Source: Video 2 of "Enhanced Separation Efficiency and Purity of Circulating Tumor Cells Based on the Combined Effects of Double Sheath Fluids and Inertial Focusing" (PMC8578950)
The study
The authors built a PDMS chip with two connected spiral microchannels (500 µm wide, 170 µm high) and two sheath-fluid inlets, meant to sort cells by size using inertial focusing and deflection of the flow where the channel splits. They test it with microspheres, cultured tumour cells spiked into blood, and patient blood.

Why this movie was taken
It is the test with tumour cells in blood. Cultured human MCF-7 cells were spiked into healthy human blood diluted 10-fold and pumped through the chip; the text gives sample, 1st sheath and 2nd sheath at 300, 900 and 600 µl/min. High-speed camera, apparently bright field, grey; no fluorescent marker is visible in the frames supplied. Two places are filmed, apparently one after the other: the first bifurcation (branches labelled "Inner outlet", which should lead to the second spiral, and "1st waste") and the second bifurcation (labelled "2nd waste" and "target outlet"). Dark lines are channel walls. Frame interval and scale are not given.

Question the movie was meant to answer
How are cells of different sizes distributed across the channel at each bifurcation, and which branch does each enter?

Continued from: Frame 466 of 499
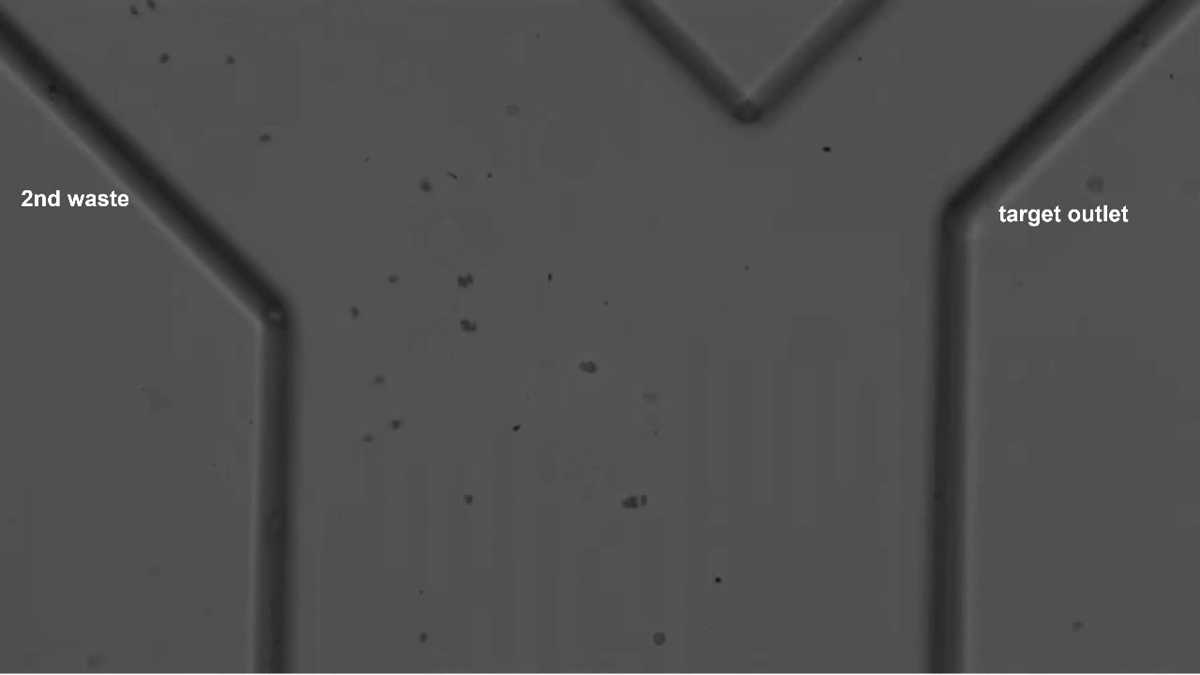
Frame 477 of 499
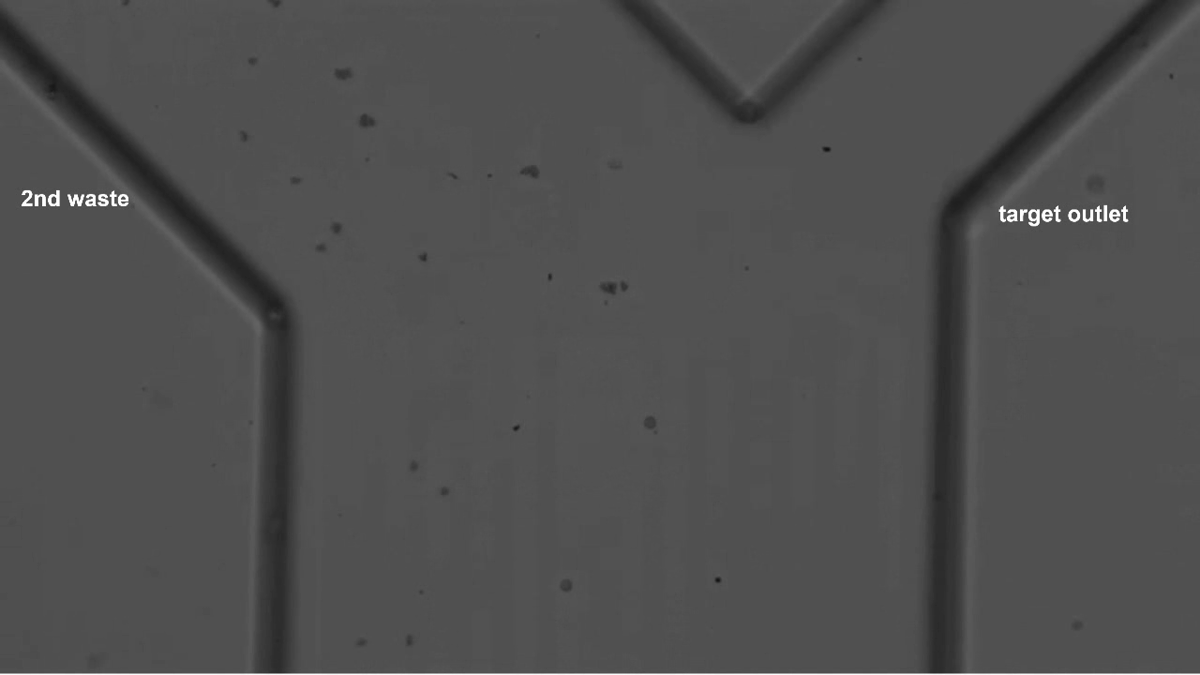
Cells of white-cell size now appear between the small blood cells and the target side, and they too lean toward the 2nd waste. Two round cells travel near mid-channel, each about 10-11 µm across if the channel is 500 µm wide. That fits small white cells, though a face-on or swollen red cell remains possible. The leading one is already slightly past the channel's midline, yet drifts back toward the waste. The offset divider probably gives that branch more than half the width of the flow, so crossing the midline is not enough to be collected. Neither cell has reached the split.

The two-lobed pair turns clearly toward the waste. The cluster behind it starts to bend the same way more slowly than some cells on its waste side, supporting slower flow ahead of the divider. A gap shows in the cluster, so its cells are probably only loosely associated. No further large, round cell appears.

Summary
Blood cells and larger cells are sorted in two steps. In curved channels generally, Dean flow carries small cells outward while size-dependent inertial lift holds large cells near the inner wall; this movie shows the resulting positions, not the forces. At the first bifurcation (frames 80-280), a dense band of mostly red-cell-sized cells fills the outer half of the channel and steadily enters the 1st waste. The inner half is nearly cell-free, but blood-sized strays leak into the inner outlet from about frame 126, most often in frames 181-230. Two large, round, blurred cells, about 16-17 µm across if the channel is 500 µm wide, also enter the inner outlet (frames 140-171) and are probably MCF-7 cells. After the title (frame 290), the second bifurcation carries far fewer cells, consistent with most red cells having been removed. From frames 316 to 491, small cells, singly or in groups, keep to the waste side and bend into the 2nd waste. One round, sharp cell of 16-17 µm travels alone near the target-side wall (from frame 391) and leaves through the target outlet by frame 432. It is probably an MCF-7 cell.

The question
The movie answers this largely, but with few large cells. Blood-cell routing is clear: the band occupies the outer half and enters the 1st waste, with a modest leak, and the remaining small cells follow the waste side into the 2nd waste. Large-cell routing rests on three unstained candidates: two take the inner outlet, one about a quarter of the width from the inner wall and the other close to the dividing line (frames 140-171), and one takes the target outlet from about a fifth of the width from the wall (frames 391-432). Large monocytes, or out-of-focus clumps at the first split, remain possible. Any loss of MCF-7 cells to the 1st waste is unknown, because the dense band could hide some. Two round cells of about 10 µm, near mid-channel at frame 477, are still drifting toward the 2nd waste when the motion ends (about frame 491), but their exit is not shown. So few cells cannot give recovery or purity.

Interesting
First, the second large candidate passes close beside the divider at the first bifurcation (frames 140-166), far from the inner-wall position of the other. Not every tumour-sized cell may be fully focused, so a small shift could lose it to the waste. Moderately sure of the position, less of the identity. Test: CD45 and EpCAM labelling, plotting size against position for many cells.

Second, some sharp cells of only 6-8 µm travel in the inner half, one even deeper than the large candidate (frames 251-275), so position alone does not report size. They may be red cells lagging in their migration, an effect proposed for another double-spiral chip with crowded blood (PMC13118628). Fairly sure of the position, unsure of the cause. Test: repeat at several dilutions and count the leak.

Third, groups longer than the candidate is wide still go to the 2nd waste (frames 386-477), although rigid long particles in straight channels focus by their longest dimension (PMC8000912). The groups may be loose or flexible; loose tumour-cell clusters might then be misrouted. Low certainty. Test: compare fixed, dispersed and aggregated cells, including MCF-7 clusters.

